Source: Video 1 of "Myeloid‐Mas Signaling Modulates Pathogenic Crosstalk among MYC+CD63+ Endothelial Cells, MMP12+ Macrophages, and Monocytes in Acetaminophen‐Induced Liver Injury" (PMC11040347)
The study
The authors give mice an acetaminophen (APAP) overdose (usually 300 mg/kg, intraperitoneal, after fasting) and study how Mas, a G protein-coupled receptor abundant on myeloid cells, affects the cells of the injured liver, using sequencing, tissue staining and imaging in living mice.

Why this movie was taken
It monitors immune cells in exposed livers of live, anaesthetised mice by DAOSLIMIT, a fast 3D light-field microscope. Four 3D panels: WT (top left), Mas1-/- (whole-body knockout) with APAP (top right), WT with APAP (bottom left), WT with APAP plus the Mas agonist AVE0991 (bottom right; normally given 2 h before APAP). Dyes and antibodies were injected into the tail vein: WGA (blue) marks vessels, Ly6C (red) monocytes, Ly6G (green) neutrophils. Plots at left trace the number of each cell type over time. The clock runs from 24:00:00 to 24:30:00 (h:min:s; the study images 24 h after APAP); play speed ×320. Scale bar 50 µm; imaged volume about 200 × 200 × 15 µm.

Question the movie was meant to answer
Do the number and behaviour of monocytes and neutrophils in the living liver differ between the four conditions?

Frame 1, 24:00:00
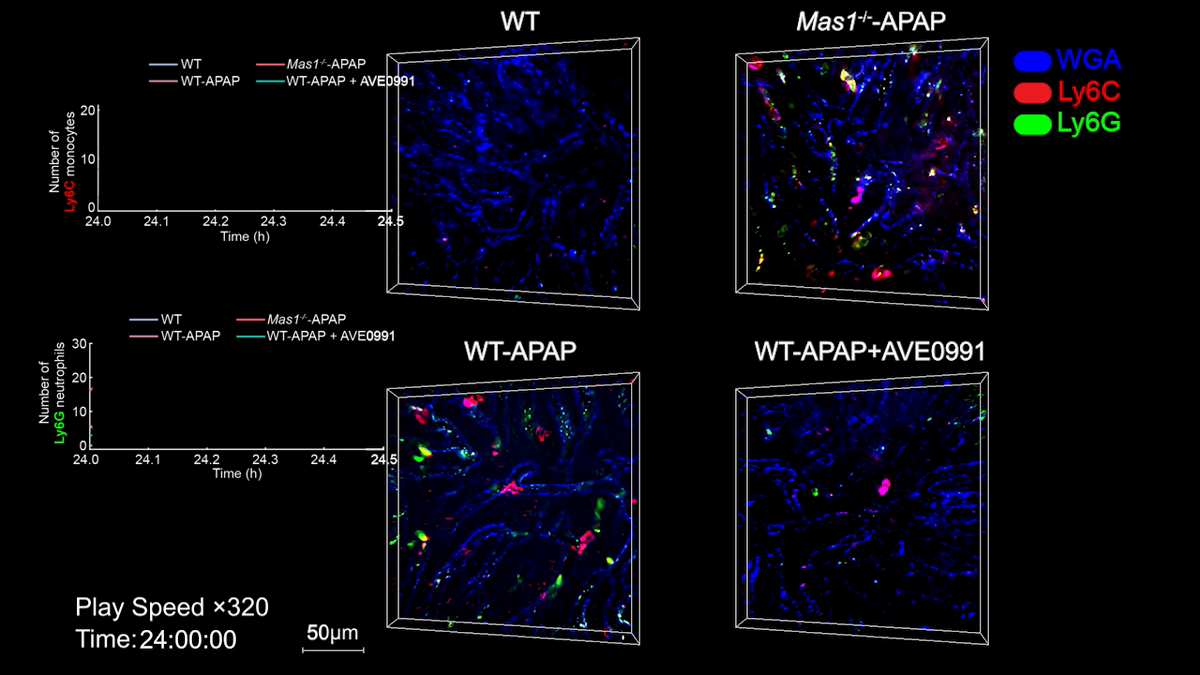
The liver sinusoid is a narrow, slow-flowing capillary where blood leukocytes pass close to endothelium, resident Kupffer cells and hepatocytes. In APAP overdose, hepatocytes convert the drug to NAPQI, which depletes glutathione and kills cells, mainly around central veins. From other work, dying cells release danger signals, and chemokines such as CXCL1/2 and CCL2 then draw in neutrophils and Ly6C-high monocytes, which can add damage but also clear debris and support repair. Mas, the angiotensin-(1-7) receptor, is abundant on myeloid cells; the experiment removes it or stimulates it with AVE0991.

At 24 h the injured livers already hold recruited cells. The uninjured WT liver shows WGA-lined sinusoids with almost no labelled leukocytes, whereas WT-APAP contains several cell-sized Ly6C and Ly6G bodies, some elongated along vessels. The Mas1-/- APAP liver looks at least as crowded, and its WGA pattern is more broken, possibly from sinusoidal damage. The AVE0991-treated liver has one prominent Ly6C cell and few Ly6G spots. Cells carrying both markers are probably neutrophils, which express some Ly6C; the small puncta may be fragments or captured antibody. A single frame cannot show whether cells are adherent or crawling, and the count traces have barely begun.

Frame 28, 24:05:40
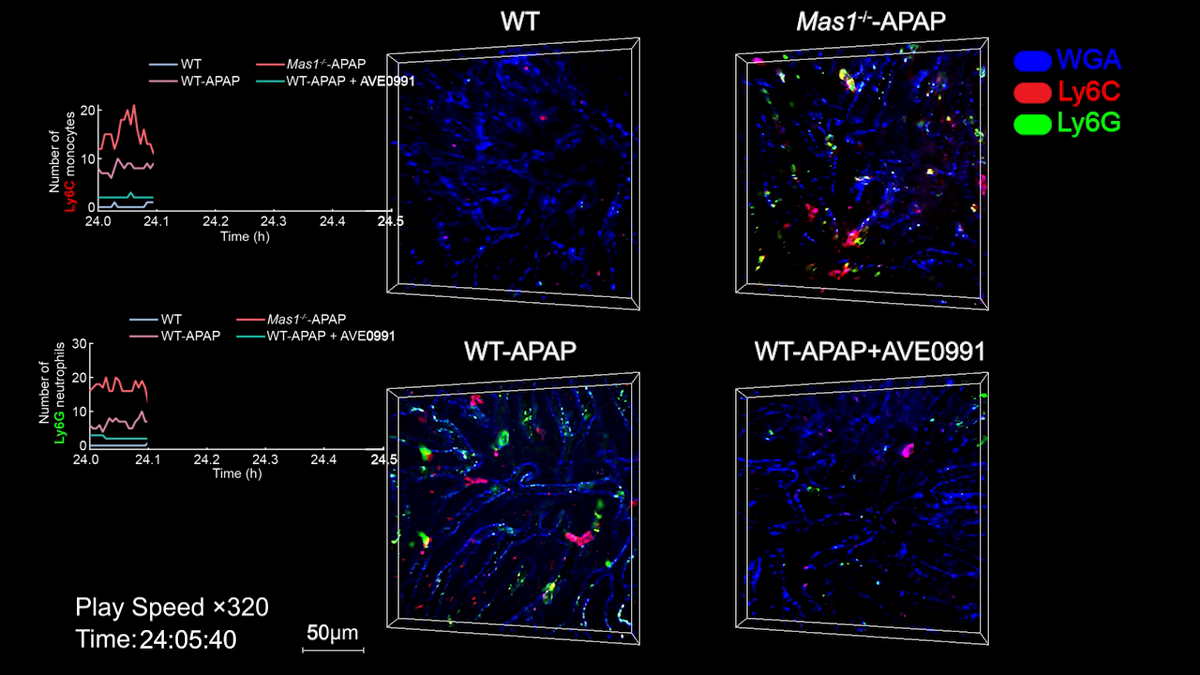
Recruited monocytes in the injured livers are now visibly crawling, holding their place or being replaced. In the AVE0991-treated liver, the prominent Ly6C cell advances steadily about 35 µm in under 6 min. At roughly 6 µm/min, this fits active crawling, probably integrin- and actin-driven, because sinusoidal blood would carry a free cell away in seconds. In WT-APAP, one Ly6C cell lingers at a vessel branch, then thins and slides along the vessel; another stretches in place, and a Ly6G cell appears late.

The Mas1-/- liver shows the most turnover: one Ly6C cell is gone within 40 s, another appears and stays, a third crawls and then stalls, and a last one arrives beside a long-staying double-labelled cell. Its monocyte count climbs from about 12 to 21 and falls back, so arrivals are balanced by losses. Both counts remain highest there, intermediate in WT-APAP, about 2–3 with AVE0991 and near zero in WT. This ranking fits Mas limiting accumulation, though each condition is one small field.

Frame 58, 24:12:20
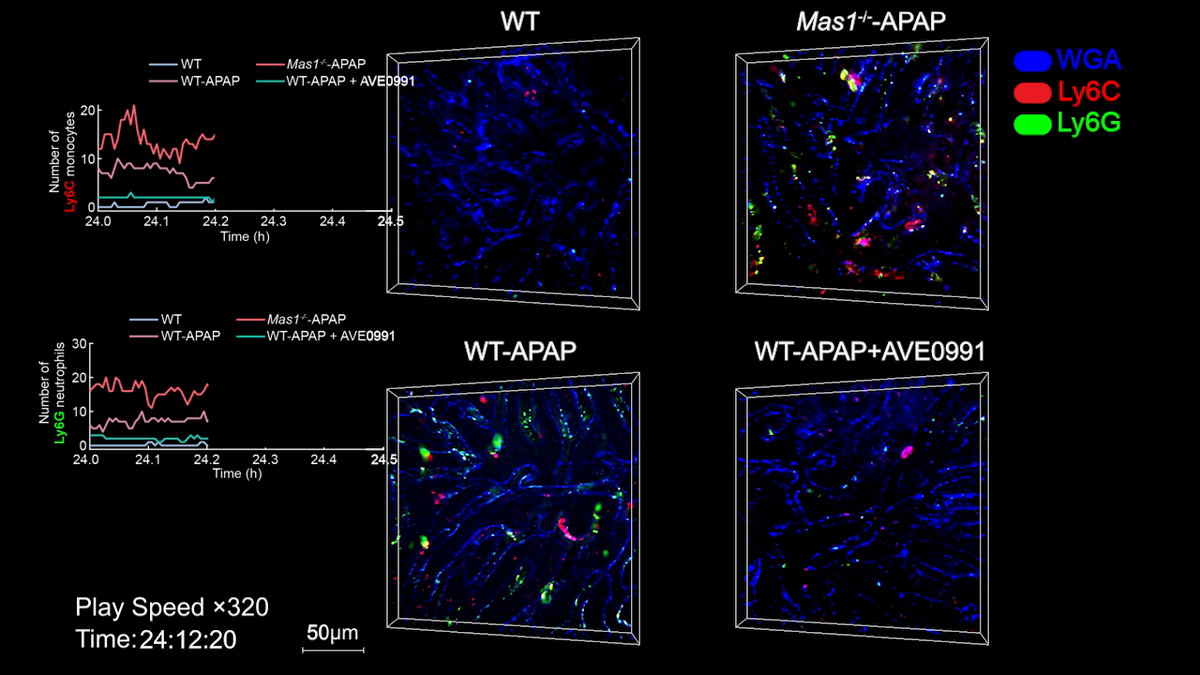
Recruited monocytes are alternating between crawling and arrest, while most neutrophils in WT-APAP stay put. In the AVE0991-treated liver, the Ly6C cell that had been advancing steadily now stops: it stretches and makes an excursion of about 8 µm before returning near its starting point. It remains attached and active, probably because adhesion or a local cue halted its migration.

In WT-APAP, a Ly6C cell bends into an arc, apparently following the vessel wall. The monocyte at the branch breaks into smaller pieces of signal farther along, probably as it thins or leaves the imaged depth. The monocyte count falls from about 9 to 4–6, while the larger Ly6G cells hold position and neutrophil counts stay near 7–10, so the two populations vary separately.

Monocytes in the Mas1-/- liver continue to turn over, their count dipping to about 9 and recovering to 15, and more Ly6C signal gathers in the lower vessels. Neutrophils also dip and recover. The ranking persists, but losses could mean detachment, extravasation or movement out of this thin volume.

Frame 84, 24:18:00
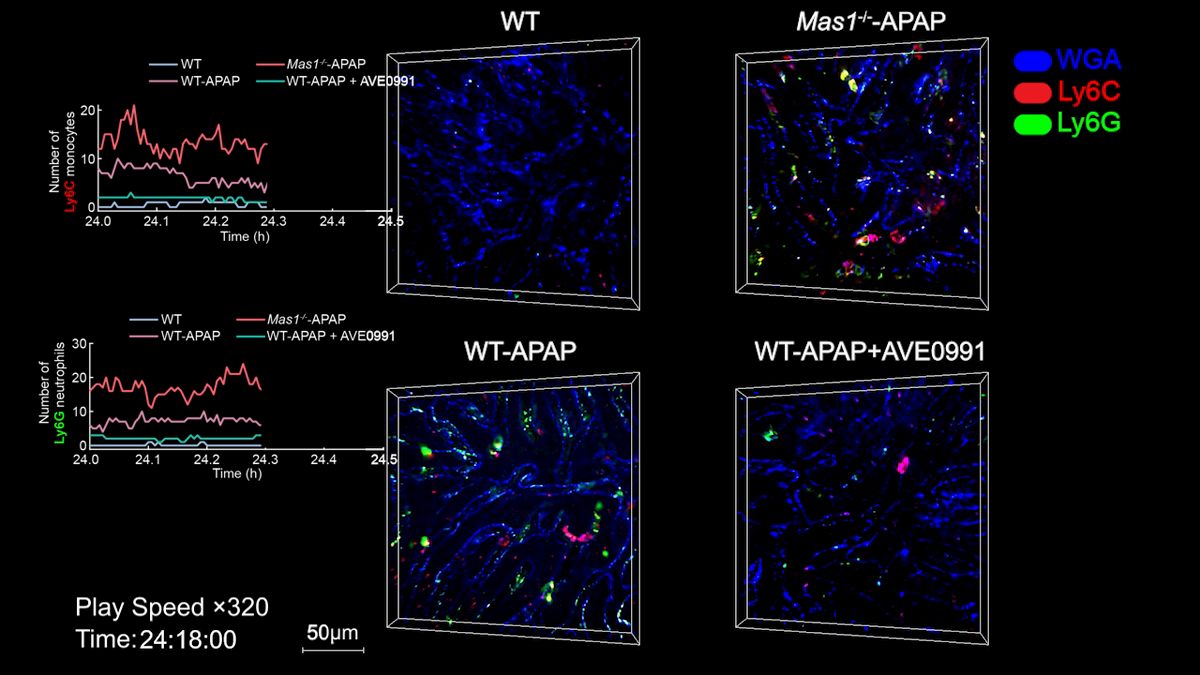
Neutrophils surge briefly in the Mas1-/- liver while its monocytes keep turning over: the Ly6G count climbs from about 15 to 24, then falls back to about 16. Monocytes peak near 17, drop to about 9 and partly recover, so the two populations again vary separately. One monocyte is lost by migration: a Ly6C cell crawls about 60 µm along the lowest vessels in 4 min, overlaps a Ly6G body for about a minute, then moves on and fades near the edge. Some double-labelled bodies can therefore be passing encounters between two cells.

In WT-APAP, the larger Ly6G cells still hold position, consistent with firm adhesion. The arc-shaped Ly6C cell flattens and shifts about 10 µm, probably probing the vessel wall, as monocytes decline to about 3–4.

The main Ly6C cell in the AVE0991-treated liver stays paused until about 24:14:40, then turns and moves about 12 µm back along its earlier path while its signal enlarges, probably by spreading or moving further into the imaged depth. Hairpin turns are known in patrolling monocytes of other vessels (PMC5742122). A Ly6G cell appears elsewhere within the last minute, so treatment leaves recruitment possible, though sparse. In uninjured WT, a small Ly6C signal disappears; patrolling monocytes usually lack Ly6C (PMC5742122), so it was more probably a classical monocyte passing through.

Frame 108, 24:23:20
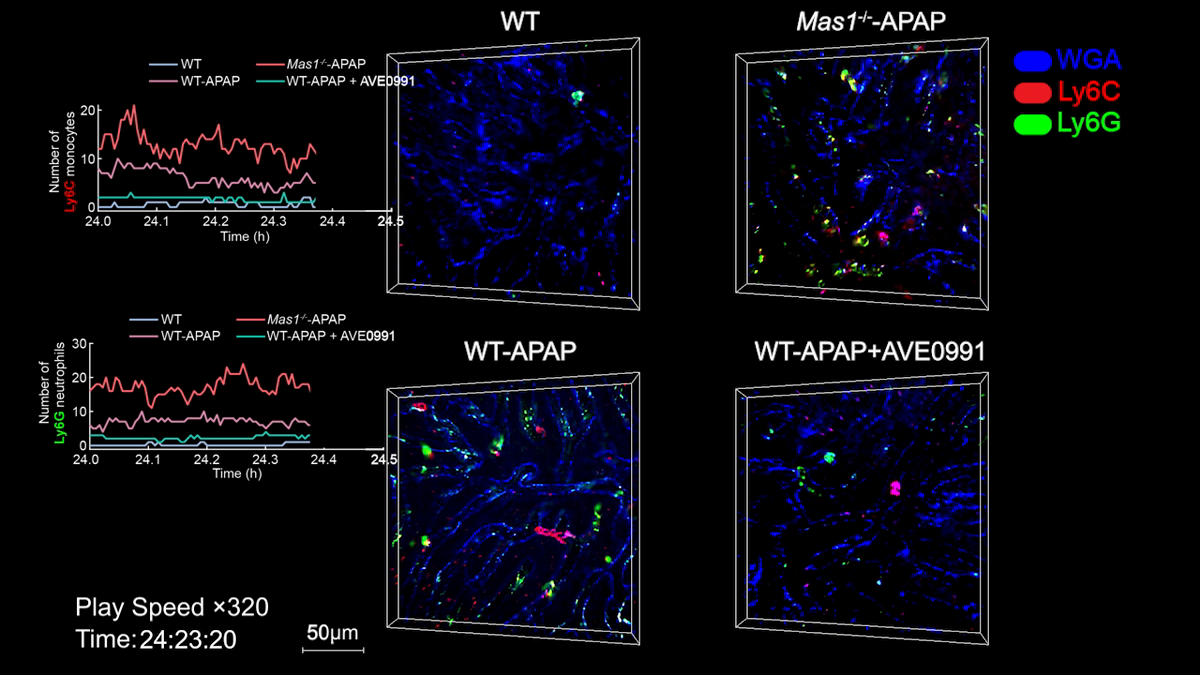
Recruited monocytes switch back from arrest to migration. In the AVE0991-treated liver, the Ly6C cell keeps crawling back the way it came, covering about 20 µm, mostly after 24:20, and ends about 10 µm from where it stood at 24:00:00. Its stop was therefore a pause followed by a U-turn, as if it were searching locally or its guiding cue had changed. The Ly6G cell there stretches and disappears, leaving a small spot present from the start. A ring-shaped Ly6G cell, roughly 10 µm long, appears at a vessel bend about 55 µm away at 24:22:00 and breaks into a row of spots, and a compact one appears nearby at the end; none can be linked.

In WT-APAP, the arc-shaped Ly6C cell retreats, and from about 24:21 a bulky Ly6C body builds at one end and pushes along the sinusoid until the signal is about 35 µm long. Its Ly6C area roughly doubles, so a second monocyte may have joined it, or more of one cell entered the imaged depth. Two other Ly6C cells arrive and stay, partly reversing the earlier monocyte decline, while the larger Ly6G cells remain in place.

Mas1-/- monocytes dip to about 7 and rebound; neutrophils rise from about 15 to 21 and fall back, again indicating exchange.

In uninjured WT, a Ly6G cell arrives within one 20 s step, holds position for over 2 min and puts out a small lobe, either routine surveillance or a response to surgical exposure. WT and AVE0991 monocyte counts now overlap, so only the higher counts separate clearly.

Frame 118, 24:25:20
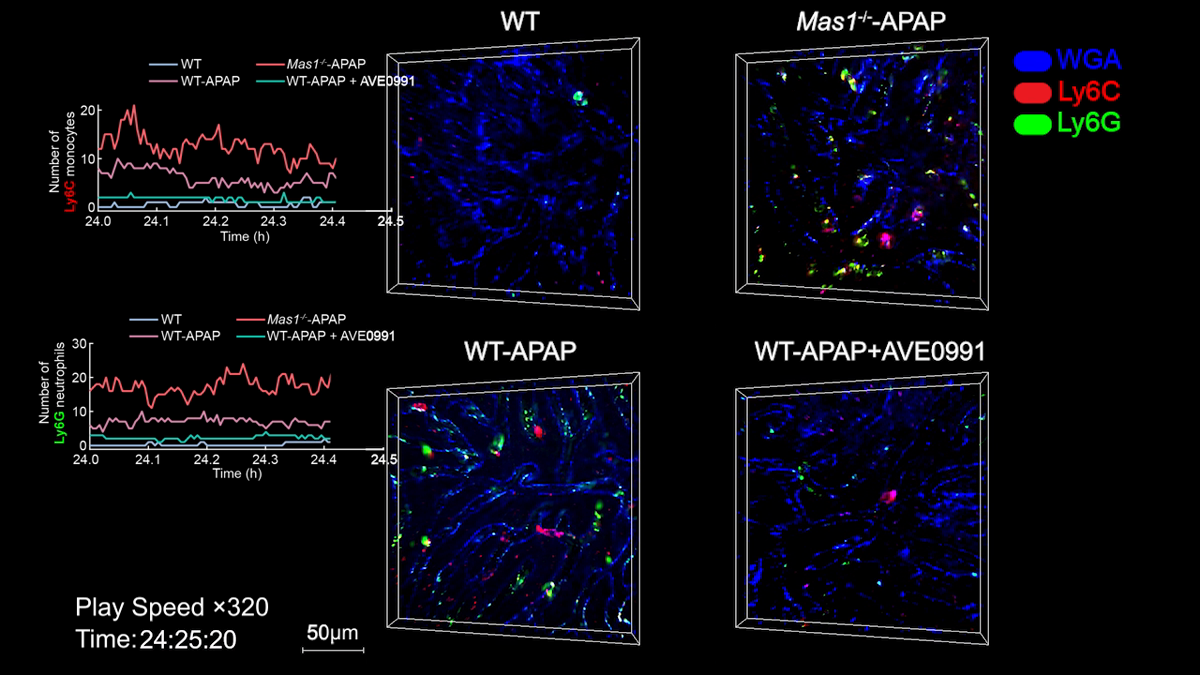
Neutrophils are now showing contrasting residence times. In the AVE0991-treated liver, the compact Ly6G cell that had just appeared is gone within 20 s, much faster than the local crawling, so it probably detached into the flow or left the imaged depth, while the spotted Ly6G group stays at its vessel bend. In uninjured WT, the Ly6G cell has held its place for over 4 min as its small lobe becomes a second bright part, consistent with firm adhesion and active shape change. Brief and lasting stays therefore do not sort simply by injury or treatment.

In WT-APAP, the long Ly6C signal stretches to about 45 µm by 24:24:00 and then divides: the leading body moves off along the sinusoid, about 25 µm in 80 s, and fades, while the rear one stays about 25 µm long. This favours two monocytes travelling in single file, although one cell shedding its front is not excluded. Another Ly6C cell near the upper vessels becomes larger and brighter, perhaps by rounding or moving further into the volume. The AVE0991 Ly6C cell slows, shifting only about 7 µm in the same direction.

The Mas1-/- monocyte count dips to about 8 and partly recovers, while neutrophils fluctuate around 17–21. Several lower Ly6C cells persist, so a resident subset coexists with exchange.

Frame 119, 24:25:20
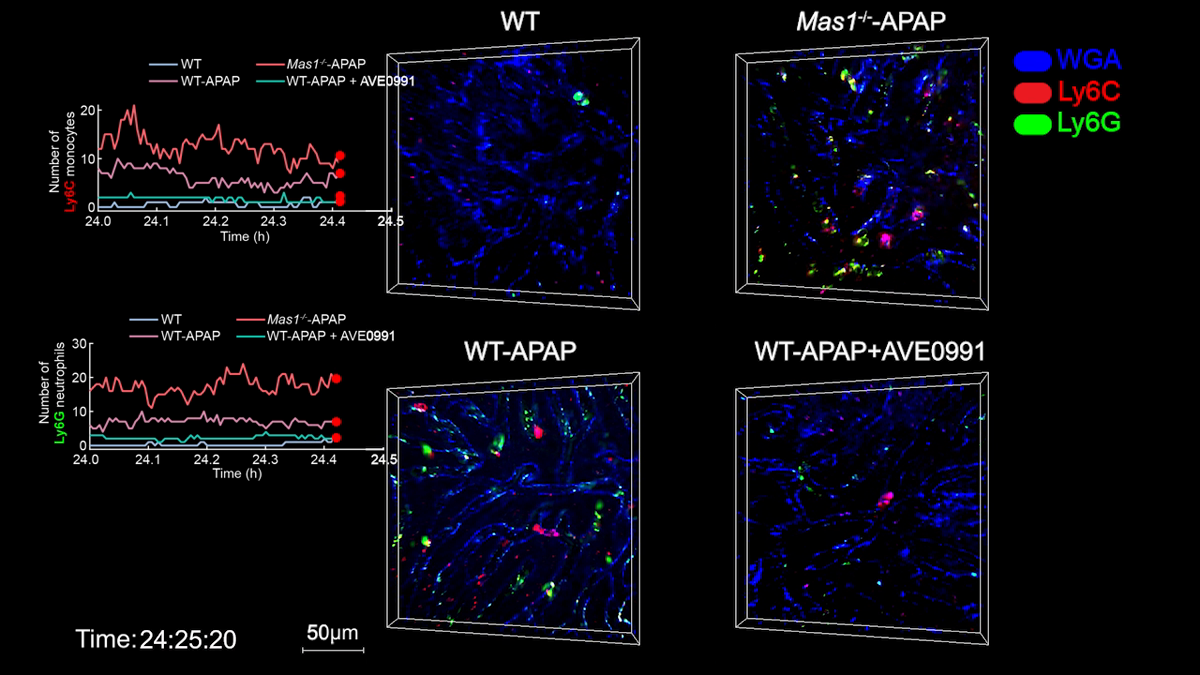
The recruited monocytes shift slightly while the firmly held neutrophils stay put. The clock stays at 24:25:20, yet the cells change about as much as between ordinary consecutive time points, so roughly one 20 s step probably separates these two views. The AVE0991 Ly6C cell moves about 5 µm further in its direction of travel and shows small lobes on that side. In WT-APAP, the rear Ly6C cell shortens slightly and the body that had separated from it fades further.

The markers give a snapshot of the balance between arrival and loss. The Mas1-/- liver holds about 11 monocytes and 20 neutrophils, WT-APAP about 7 of each, and the AVE0991-treated and uninjured livers only about 1–2 monocytes and 2 neutrophils each. Neutrophils therefore differ more than monocytes between Mas1-/- and WT-APAP at this moment, which fits Mas restraining neutrophil accumulation, directly or through less injury and chemokine release. The counts cannot separate these routes, and with single small fields, the overlap between AVE0991 and WT does not show that treatment fully restores the uninjured state.

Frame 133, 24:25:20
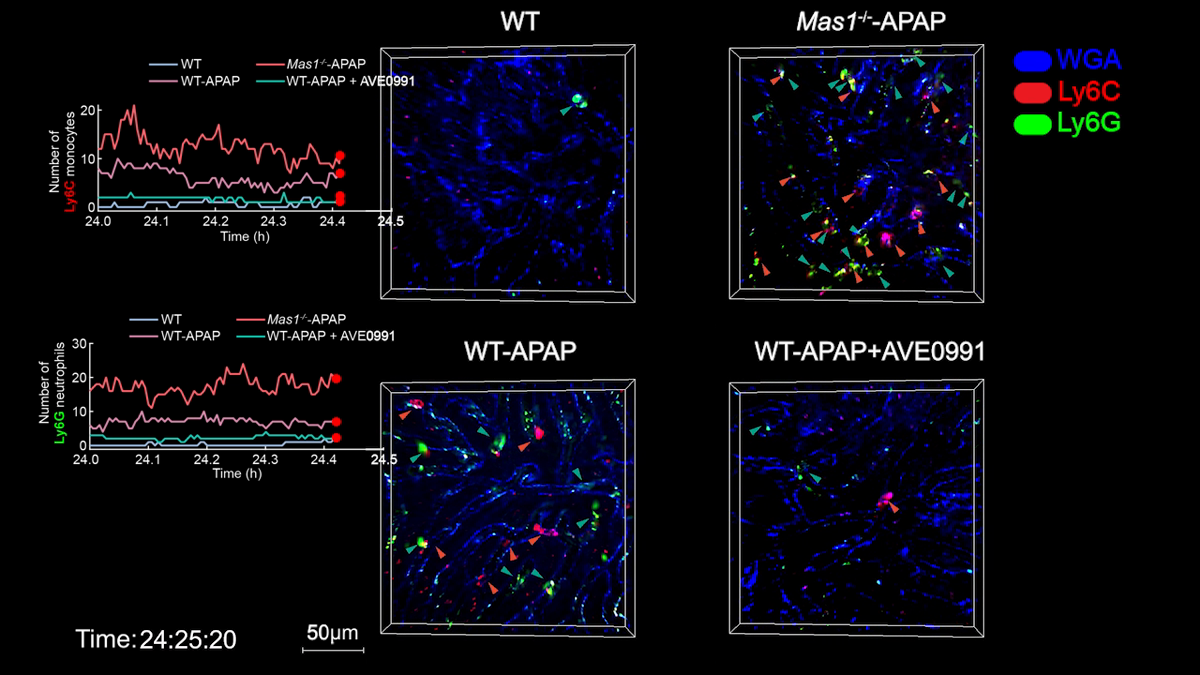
The livers again show no biological change: the clock stays at 24:25:20 and the cells keep their outlines and relative positions while the volumes are turned. Arrowheads now mark the counted cells, showing how they are distributed.

In the Mas1-/- liver, counted neutrophils and monocytes are spread across the field but crowd into the lower vessels, often side by side, perhaps because activated endothelium or local chemokines hold both. In WT-APAP, about seven of each lie more separately along the vessels. The AVE0991-treated liver has one marked monocyte and two neutrophils. Uninjured WT has only its long-staying Ly6G cell marked, so the earlier figures of 1–2 monocytes and 2 neutrophils there look slightly high.

Several double-labelled bodies in the Mas1-/- liver have both kinds of arrowhead beside them. If those are Ly6C-expressing neutrophils, its monocyte count is inflated; closely apposed cells are the alternative. The neutrophil excess is therefore the firmer difference.

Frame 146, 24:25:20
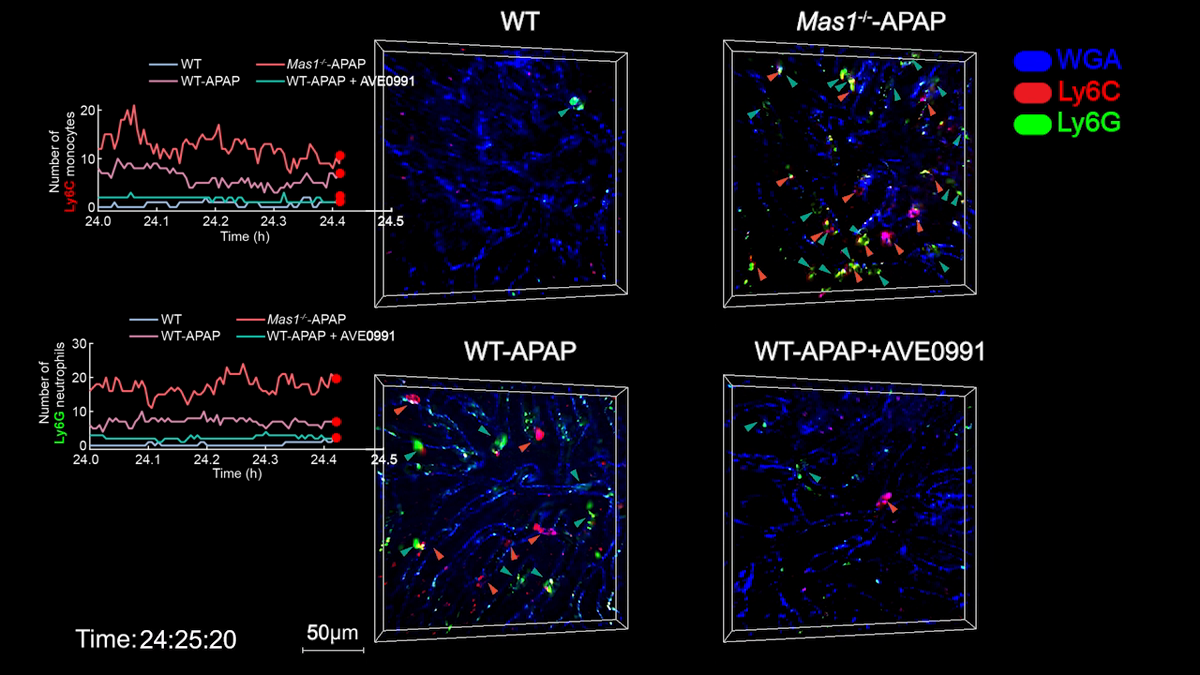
The livers show no new behaviour, because the clock remains at 24:25:20 and the marked cells keep their shapes and relative positions as the volumes turn. The counts also stay fixed, so this is still one moment of the balance between arrival and loss.

The turning view gives a modest check on cell identity. Several bodies in the lower Mas1-/- vessels keep their Ly6C and Ly6G signals together, which slightly favours Ly6C-expressing neutrophils over separate cells stacked in depth. The turn is too small to exclude tightly apposed cells.

WGA signal also overlaps the main Ly6C cell in the AVE0991-treated liver, some Ly6C cells in WT-APAP and the lone Ly6G cell in uninjured WT. WGA binds sialic acid and N-acetylglucosamine, so it probably labels these leukocytes' own glycocalyx, or reflects close contact with endothelium. Either fits cells within or against sinusoids, but does not prove they are intravascular.

